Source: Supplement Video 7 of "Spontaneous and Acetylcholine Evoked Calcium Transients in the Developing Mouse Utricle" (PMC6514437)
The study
The authors image intracellular calcium in utricles (a vestibular sensory organ) excised from Gad2-G5-tdT mice at ages from birth to old age, at rest and when the efferent neurotransmitter acetylcholine (ACh) is applied.

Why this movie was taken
It covers the mature end of the age series, an excised, perfused utricle from a 533-day-old mouse (P533), with 100 µM ACh puffed on (1 s in the related figure; by default 10 s after the start, not confirmed for this file). Single panel, swept field confocal, one focal plane, 60x objective, 100 ms per frame; the printed clock runs from 0 to 100 s. Blue: resting fluorescence of the calcium indicator GCaMP5G, which mainly reflects how strongly a cell expresses it; the paper treats strongly blue cells as hair cells. Green: ΔF/F, the change in indicator fluorescence reporting calcium changes. Cell types are not labelled in the frames. Axes are in µm (field about 138 µm). An "ACh" label with a green line is at upper right; its exact meaning is not stated. Fluid motion from a puff can distort the image.

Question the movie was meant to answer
Does calcium signal change over time in the mature utricle, where, and does it differ before and after ACh?

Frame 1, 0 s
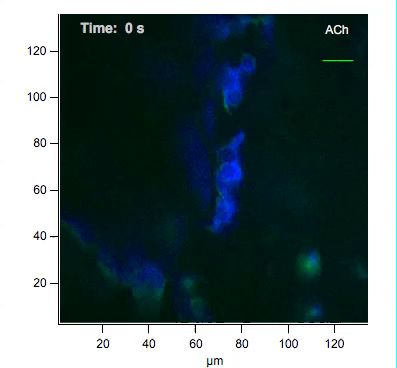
The utricle's sensory epithelium contains hair cells that convert head tilt and linear acceleration into receptor potentials, supporting cells that surround them, and afferent terminals that carry the signal to the brain. Cholinergic efferent fibres from the brainstem feed back onto it. In other vestibular work, ACh opens calcium-permeable α9α10 nicotinic receptors on type II hair cells, and the entering calcium activates SK potassium channels that hyperpolarize the cell; ACh also acts on afferents through other receptors. The puff mimics efferent release, testing whether cells in this old organ still answer with calcium, and whether any signal without ACh.

Here, a broken row of strongly GCaMP5G-expressing cells, about 10 µm across, crosses the field. By the paper's criterion they are hair cells; one has a dimmer centre, probably its nucleus. Fainter elongated profiles beside them express less indicator or lie out of focus, and could be supporting cells or other elements.

The tissue appears mostly quiet: the interiors of the bright cells show little ΔF/F. Signal is limited to thin cell edges, where slight movement could produce it, and a few small patches near the bottom of the field. One frame cannot show whether those patches are active calcium signals or steady offsets.

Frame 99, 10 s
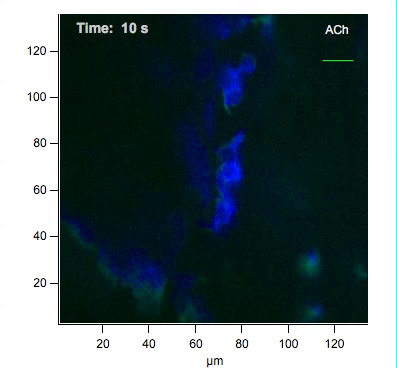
Several small sites raise and clear calcium within seconds, probably before any ACh arrives if the default 10 s puff applies. The ACh label has been present since 0 s, so it does not mark the puff.

A spot a few micrometres wide beside the strongly expressing cell with a tapering neck flares near 1 s and fades over about 2 s. In the low cell group, the patches seen at the start fade within about 2 s, and a thin process there lights near 2 s and again near 9 s; the second time the signal reaches the base, about 15 µm away, roughly half a second later and is still fading at 10 s. Near 7 s the lower end of an elongated profile beside the hair cell row and an element at the top of the row brighten, then return to baseline. Because different places rise at different times with little tissue displacement, spontaneous calcium transients fit better than movement or bleaching. If these are supporting cells, release from IP3-sensitive stores is one plausible source; a neurite is also possible, especially for the spot.

The presumed hair cells stay quiet inside, and their lit edges persist. So do the two rounded patches apart from the row, which look more like steady offsets than activity.

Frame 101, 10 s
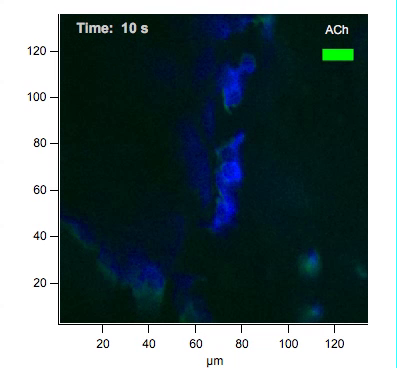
ACh delivery probably begins here: the line under the ACh label becomes a filled block at 10 s, matching the default puff time. The line therefore most likely meant "off" and the block marks the puff, which refines my earlier remark about the label and supports reading the earlier transients as spontaneous, arising before any ACh.

The row's cell bodies have not yet responded. The presumed hair cells keep quiet interiors and the same thin lit edges, the base of the low cell group remains modestly raised as it was just before, and the tissue has not shifted, so no fluid jolt is evident. Only the small spot beside the cell with the tapering neck is just starting to rise, about 9-10 s after its previous flare. With no sign that the fluid has arrived, this is probably another spontaneous transient rather than an answer to ACh.

Only about a frame (100 ms) has passed, so the silence elsewhere does not show insensitivity. ACh must still reach the epithelium, and GCaMP5G follows calcium with a lag. Nicotinic entry could appear within a fraction of a second, whereas muscarinic release from stores would typically take seconds.

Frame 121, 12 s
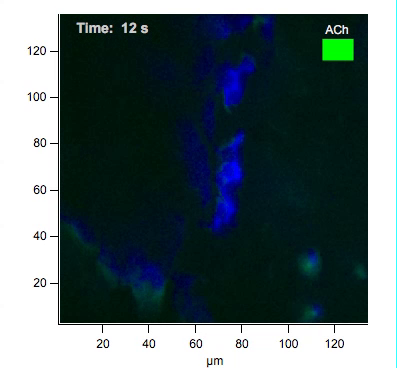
The puff probably reaches the tissue and jolts it before any clear calcium answer appears in the cell bodies. Around 11 s the hair cell row and the elongated profiles beside it shift and change outline together, then settle back by about 12 s. The profiles and the upper hair cell brighten briefly during this recoil, while the low cell group's base dims and returns, so displacement or a focus change explains these swings better than calcium.

The small spot beside the cell with the tapering neck completes the rise that began at 10 s, half a second before the visible shift, is still there as the tissue recovers, and fades by 12 s. It sits where the spot flared near 1 s and began before the shift, so a local calcium rise in a neurite or supporting cell process is much likelier than movement, and ACh is not needed to explain it.

The presumed hair cells end without a sustained interior rise; their signal is slightly lower than before the jolt, probably because the tissue has not returned exactly to its plane. No lasting nicotinic calcium entry is visible in this plane; slower responses remain possible. The block reaches full height within half a second and persists past 1 s, so it may mark a longer puff or ACh presence rather than a 1 s pulse, correcting my earlier reading.

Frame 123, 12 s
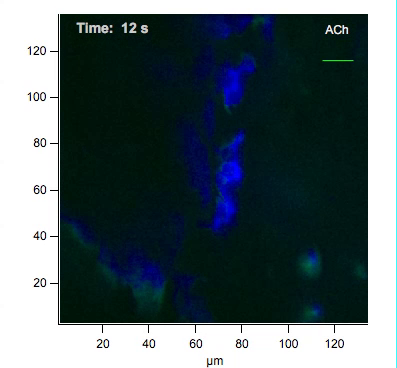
The epithelium stays calm as ACh delivery apparently stops: the block collapses to a line while the clock still reads 12 s. The presumed hair cells keep quiet interiors and the same faintly lit edges, the base of the low cell group remains modestly raised, and the rounded patches apart from the row are unchanged. Nothing shifts, so the end of the puff brings no visible recoil.

This abrupt end makes the block more likely a marker of puff delivery, lasting roughly 2 s on the whole-second clock, than of how long ACh stays in the tissue, as I had suggested.

ACh probably lingers among the cells until perfusion and cholinesterase clear it, so receptors may still be occupied. By now fast nicotinic calcium entry would probably have shown if it were large in this plane; small or local entry could be missed. Slower muscarinic release from stores, in supporting cells or neurites, remains possible over the coming seconds.

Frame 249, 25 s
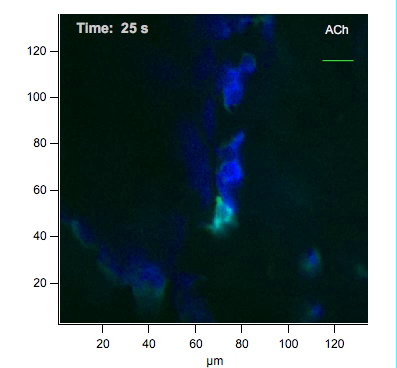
The epithelium now produces large calcium transients, the strongest so far. The lowest strongly expressing cell of the row stays quiet until 16 s, brightens throughout most of its body, has largely cleared by 19 s, and fires again at 24 s in nearly the same pattern, still bright at 25 s. In between, near 19 s, the elongated profile beside the row and an element at the top of the row rise, followed within a second by an oblique element wedged between the lowest and middle cells, while the lowest cell's base is near baseline. A faint profile beside the upper cell rises weakly at 17 s. The outlines stay in place, so these are calcium changes, not recoil.

The small spot (18 s) and the low group's thin process (17 and 22 s) go on firing every 5-10 s, much as before the puff, so they need no ACh. The row's cells differ: none fired in the ten seconds before it. The first clear rise comes about 5 s after the jolt. That delay and the repetition fit IP3-driven store release and reuptake better than brief α9α10 entry, possibly through muscarinic receptors, which in mice carry the efferents' slow excitation, building over seconds (PMC7806594). The jolt or chance timing could also explain it. The near-simultaneous rises at 19 s could reflect shared drive or coincidence. By expression the lowest cell is a presumed hair cell, but a supporting cell or nerve ending wrapped around it could produce this signal.

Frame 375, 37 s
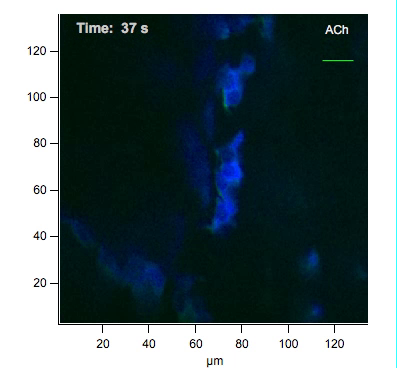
The lowest cell keeps cycling calcium, and a second strongly expressing cell joins it. After its 24 s transient, the lowest cell is at baseline by 27 s, rises again by 33 s, and has largely cleared by 37 s. With the 16 s transient, its peaks come roughly 7-10 s apart, a rhythm consistent with repeated store release and reuptake, although repeated electrical activity with calcium entry could also produce it.

At 33 s the cell with a tapering neck, above the middle cell, rises too, while the middle cell between them stays quiet. Shared drive or coincidence therefore fits better than a wave passing cell to cell, and one match cannot separate those two. Both signals outline a dimmer centre, perhaps an indicator-poor nucleus or a wrapping calyx or supporting cell.

The small spot fires three times (26, 32 and 36 s), the lower end of the elongated profile and a small lobe of the upper cell rise at 30 s, the element at the top of the row repeats at 32 s, and the low group lights at 27-28 and 36 s. At 36 s its base again follows the thin process by about half a second. Under these transients, baseline signal climbs slowly in the row and profiles together while the rounded patches fade. A trend shared by such different cells after the jolt suggests slowly settling focus more than calcium. ACh may have promoted the transients, but cannot be shown to drive them.

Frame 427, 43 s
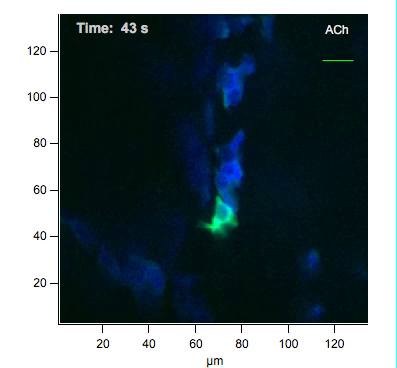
The lowest cell fires its fourth and perhaps strongest calcium transient, about 9 s after the last, so its slow rhythm outlasts the puff by some 30 s. Its base and a side process begin rising just before 42 s, ahead of the body, and by 43 s the signal surrounds a dimmer centre, so calcium probably spreads from the base through the cell within a few tenths of a second.

The oblique element above it, last seen active at 19-21 s, rises at 41 s and fades by 43 s. The sequence hints at coupling, but the lowest cell starts at its far end, so simple contact spread is unlikely. A cell at the top of the row, beside the element that fired at 19 and 32 s and distinct from it, rises at 38 s and decays over about 3 s, while the faint neighbour beside the upper cell rises weakly at 40-41 s.

Staggered, seconds-long transients still favour store cycling. The side process fits a supporting cell or nerve ending, but mature type II hair cells also bear basolateral processes, so identity stays open, as does ACh's role.

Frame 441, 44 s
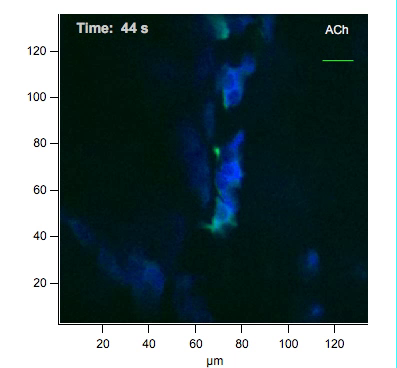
The lowest cell now clears its fourth calcium transient while two other sites switch on. Its body dims steadily over about a second, probably as SERCA and plasma-membrane pumps remove calcium, but its base and side process remain the most active parts. The base also rose first, so it may be where calcium enters or is released. Thin processes, with little volume per membrane area, could also simply show larger changes.

An element at the top of the row rises within a few tenths of a second and stays raised. It is not the cell that fired at 38 s but its neighbour, last active at 19 and 32 s, so it repeats every 11-13 s and the lowest cell is not the only repeater.

The spot a few micrometres wide beside the cell with the tapering neck brightens just before 44 s, while that cell's body stays quiet. The tissue is still and this is the site that flared near 1 s, again as the puff began, and several times since, so it is a recurring local calcium rise, probably in a nerve terminal or a supporting cell process crossing the focal plane. Its flares before fluid reached the tissue mean that ACh is not required.

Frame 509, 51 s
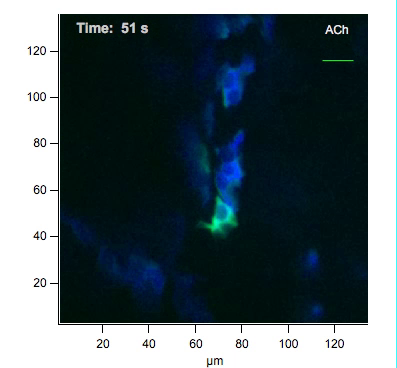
The lowest cell's calcium rhythm persists nearly 40 s after the puff: it reaches baseline by 46 s, then shows its fifth transient at 51 s, again strongest at the base and side process and around a dimmer centre. Peaks near 17, 24, 34, 42 and 51 s suggest a refractory cycle, probably of store release and refilling. This outlasts a brief nicotinic current, although lingering ACh or spontaneous activity could sustain it. In young utricles, signals that envelop a smaller cell in this way have been read as calyces (PMC8455828), so a nerve ending around a hair cell remains a candidate.

The middle cell, quiet until now, rises mainly along its side away from the elongated profile from about 48 s, and the oblique element peaks just after it, at about 50 s, fading as the lowest cell peaks. The oblique element also preceded the lowest cell at 41-43 s, which strengthens the case for coupling, perhaps by a diffusible signal, but two similar rhythms could align by chance.

The elongated profile beside the row lights at 46 s at its lower end and diffusely on its outer side, then along its row-facing side at 50-51 s, so it probably contains several cells or processes. At the top of the row, a third element peaks near 48 s as the local spot, now faded, stays quiet.

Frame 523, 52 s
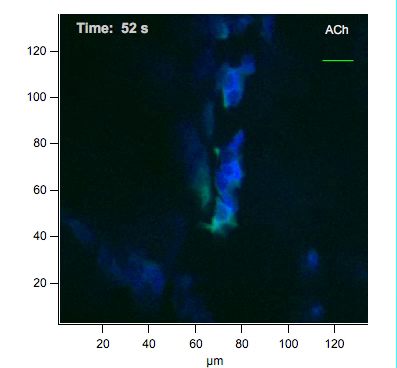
The lowest cell is clearing its fifth calcium transient, while calcium rises briefly at two neighbouring sites. As at 43-44 s, its body dims first and the base and side process stay highest, so this uneven recovery is a repeatable property of the cell.

In the elongated profile, the row-facing part active at 51 s fades as the lower end lights. The new signal begins at the lower tip, extends upward within a few tenths of a second, then wanes by 52 s. Starting at the far end argues against one wave running down a single cell and supports several overlapping cells or processes. The same end was active near 7 s, before the puff, so ACh is not required there.

The small spot beside the cell with the tapering neck reappears about 7 s after its 44 s rise, while that cell stays quiet. Recurrence with still tissue favours real local calcium in a neurite or cell process over movement. These sites follow the lowest cell's peak, but one sequence cannot establish coupling.

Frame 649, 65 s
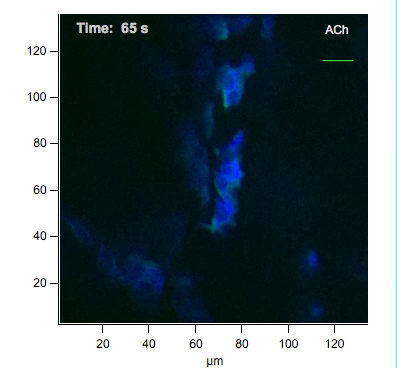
The lowest cell's calcium rhythm continues 50 s after the puff, but it no longer keeps a fixed order with its neighbour. The cell is at baseline from 54 to 58 s, makes a strong sixth transient at 60 s and has cleared by 63 s, about 9 s after its last peak and without obvious decline. That favours an intrinsic store or membrane oscillator over one fading ACh response.

The oblique element is quiet at 60-61 s and lights at 63 s, after the lowest cell, reversing the order at 41-43 and 50-51 s. This weakens my case for coupling and better fits separate rhythms drifting past each other. Its signal joins a rounded body with a dim centre below the middle cell, so both are probably one cell with a tapering process.

Elsewhere, activity stays staggered: the top element that fired at 44 s and, weakly, the elongated profile's outer side rise at 56 s, the faint neighbour beside the upper cell at 58-59 s, two other top elements at 60 s with the lowest cell, and the small spot at 62 s. The low group's thin process lights at 54 and 61 s. By 65 s nearly all are quiet, which is a pause between transients rather than exhaustion, judging by earlier lulls.

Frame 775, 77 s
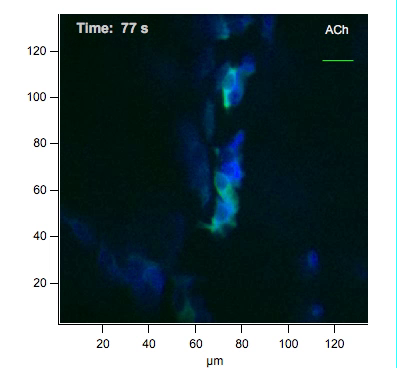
The epithelium is recruiting further cells more than a minute after the puff, so the activity is not running down. The cell with the tapering neck fires through its body and neck at 66 s, its first clear transient since 33 s, along with a top element. The small spot beside it lights at 71 and 76 s while that cell is quiet, so the spot probably belongs to another structure.

Near 74 s one half of the upper cell surges, perhaps the strongest signal yet, and takes over 2 s to fall by half, while the other half barely changes. I described one cell, but at least two lie there; the active one has an oval body and a narrow extension. That extension matches the edge lit since the start, but an active cell there does not show that the steady edge was raised calcium; an offset from the tissue's shift at the puff remains as likely. The faint neighbour and the elongated profile's lower end rise within half a second of the surge, by shared drive or coincidence.

The lowest cell is active at 68 and 76 s, keeping its roughly 8 s cycle. The oblique cell now fires with it, consistent with drifting rhythms. Such different intervals suggest cell-specific excitability more than a common ACh response.

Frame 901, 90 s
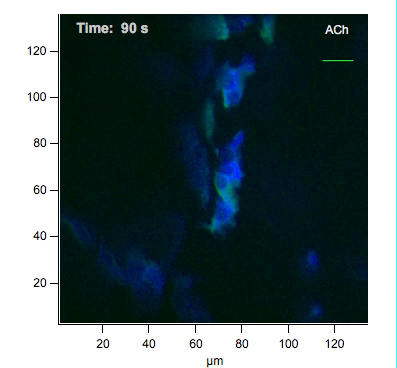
The epithelium keeps producing staggered calcium transients almost 80 s after the puff, now including a strong one in a faint spindle-shaped cell just below the upper cell. This profile had shown no transient before; it is separate from the faint neighbour that fired at 58 and 74 s. Its signal starts at the upper end near 85.5 s, fills the 17 µm profile to its lower tip within about half a second, near 30-40 µm/s, and has mostly cleared by 90 s. The fast spread and slow decay fit regenerative store release followed by reuptake; its shape and weak expression suit a supporting cell, but a neurite is possible.

The lowest cell is quiet from 80 to 86 s, then fires at 88 s, again strongest at its base and side process. This 12 s gap, its longest, shows a looser rhythm of 7-12 s. The oblique cell follows at 90 s, about 13 s after its last transient, as at 63 and 77 s, so the two cells probably run separate clocks.

Between these events the low group (79 s), small spot (81 and 86 s) and lower end of the elongated profile (83 s) take turns, and two top elements rise by 90 s. Such ongoing turnover makes spontaneous activity more likely than a lingering ACh response.

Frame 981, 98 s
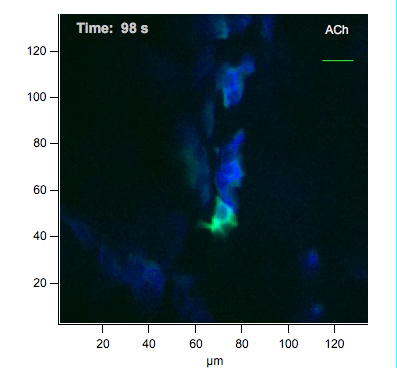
The lowest cell completes another calcium cycle at 98 s, about 10 s after its last and still strong nearly 90 s after the puff. The signal again rings a dimmer centre and fills the base and side process, so a self-renewing store or membrane oscillator remains the best fit. The oblique cell is quiet, as separate clocks would predict.

The elongated profile's row-facing side flares at 91 s and clears by 93 s; its outer side then lights alone at 98 s, strengthening the case for separate cells. The small spot brightens with the 91 s flare, perhaps as part of the same cell or by coincidence.

Beside the low group, two faint cells take turns. The one with the thin side process lights at its upper end near 91.4 s and its lower end, about 15 µm away, follows 0.6 s later. That is near 25 µm/s, the speed of store-release waves in neonatal inner ear supporting cells (PMC8455828). A rounded neighbour rises at 93 s, and a small spot about 12 µm higher follows within 0.4 s. A top element peaks around 93 s and decays over several seconds; the tapering-neck and middle cells rise weakly at 95-96 s.

The old utricle clearly sustains calcium activity. The lowest cell stayed silent for the first 16 s, longer than any later gap (12 s), so its behaviour probably did change after the puff, but nothing here separates ACh from the jolt.

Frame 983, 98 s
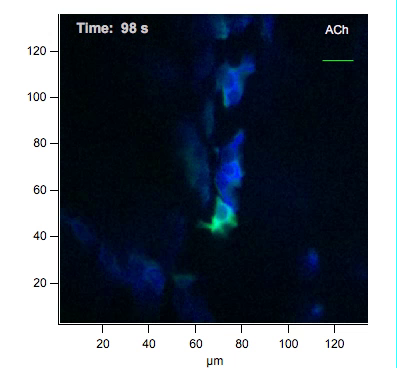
The lowest cell holds its calcium high for less than a second more, near the top of its cycle, while a new signal starts beside the low group. The cell's base and side process remain strongest and its centre dimmer, so release or entry probably still roughly balances pumping, and clearance is not yet obvious.

The upper end of the faint cell with the thin side process, quiet moments earlier, lights as a thin band about 10 µm wide. It rises although the faint signal across the whole field drops at the same moment, and the tissue stays still, so a local calcium rise is likelier than flicker or movement. Its shape matches the cell that fired at 91-92 s, not the rounded neighbour and small spot of 93-94 s, so this is that cell's next cycle, 6-7 s later. Its lower end is dark, so the transient starts at the upper end, as it did at 91 s.

The oblique cell stays quiet. The rise is too late to assign to ACh.

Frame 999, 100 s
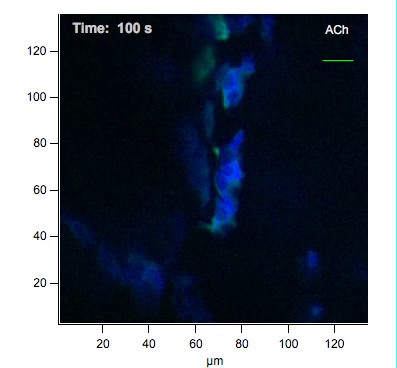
The lowest cell clears its calcium as other sites switch on, so the old epithelium is still active when the recording ends. Its body falls close to baseline within about 1.5 s while the base and side process stay raised, the same uneven recovery as at 44 and 52 s, probably reflecting pumps acting against local release or entry.

In the faint cell beside the low group, the signal moves from the band out along the thin side process and fades by 99-100 s without reaching the lower end. At 91-92 s it did reach it, so release at the upper end does not always trigger the rest of the cell, perhaps because the lower stores have not yet recovered. The small spot flares at 99 s, about 8 s after its last rise, with no clear flare in the elongated profile's row-facing side, so their pairing at 91 s was probably coincidence.

The top element rises first, then a faint profile beside the upper cell about half a second later. A signal may pass between them, but one sequence cannot show it.

Calcium plainly changes over time in this mature utricle, in individual cells and before the puff too; an effect of ACh remains unproven.

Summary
In the utricle, hair cells convert head movement into signals, supporting cells surround them, and cholinergic efferents feed back onto the epithelium. In this old utricle, small sites fired before the puff (a spot beside the tapering-neck cell at 1 s, a thin process at 2 and 9 s, the elongated profile and a top element at 7 s), while the strongly expressing row, presumed hair cells, stayed quiet inside. The marked ACh delivery (10-12 s) coincided with a tissue jolt near 11 s but no clear immediate calcium rise. From 16 s the lowest cell of the row cycled calcium every 7-12 s, about 9 s on average (peaks near 17, 24, 34, 42, 51, 60, 68, 76, 88 and 98 s), strongest at its base and side process. Other cells joined at their own times: the oblique cell (20, 41, 50, 63, 77, 90 s), the tapering-neck cell (33, 66 s), half of the upper cell (74 s) and a spindle-shaped cell (86 s). Slow, repeated transients suggest store release and reuptake, although calcium entry during electrical activity is possible. Activity continued to 100 s.

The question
Partly. Calcium clearly changes over time, in individual cells and small processes along the row, in the elongated profile beside it, in the low group and at the top of the row. Activity does differ before and after ACh: the small spot and thin process fire every 4-12 s throughout, whereas large, repeated transients in the row start only at 16 s. The lowest cell's first 16 s of silence is longer than any of its later gaps (12 s at most), so its activity probably did rise after the puff. The movie cannot show that ACh caused this. The baseline lasts only 10 s; the jolt may have stimulated cells or shifted focus; and there is no vehicle puff. In the study's P8 utricle, several cells rose about 1-3 s after the 10 s mark and stayed raised for 20 s or more; no such response appears here. Activity undiminished near 90 s after the puff argues against a simple, brief ACh response.

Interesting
1. The lowest cell repeats a loose 7-12 s cycle and the oblique cell drifts against it, and near-simultaneous transients across the field are no more common than chance predicts, suggesting cell-specific oscillators. I am confident of the rhythm, not of its mechanism or the cell type; a calyx around a hair cell is possible. Long baselines, store depletion (thapsigargin), calcium-channel block and hair cell, calyx or supporting cell markers would test this.

2. A spot a few micrometres wide beside the tapering-neck cell fires about every 7 s (1, 10, 18, 26, 32, 36, 44, 51, 62, 71, 76, 81, 86, 91, 99 s), from before the puff. In a faint cell beside the low group, transients begin at the thin process's end and reach the other end, 15 µm away, about 0.5 s later in roughly every second cycle (9, 22, 36, 61, 77, 92 s). That speed, about 30 µm/s, resembles store-release waves in neonatal supporting cells (PMC8455828). I am fairly sure both are local calcium, but unsure of the cell types. Fast z-stacks, neurite labelling, tetrodotoxin and IP3-receptor block would help.

3. From about 12 to 45 s, baseline signal climbs in the row, the profiles and the spindle together, while the two rounded patches and the low group's base fade, so "steady offsets" was too strong for the patches. A slow focus drift after the jolt explains opposite changes in such different structures best; a slow calcium rise after ACh is possible, but my confidence in it is low. Vehicle puffs and a calcium-insensitive reference dye would separate these.

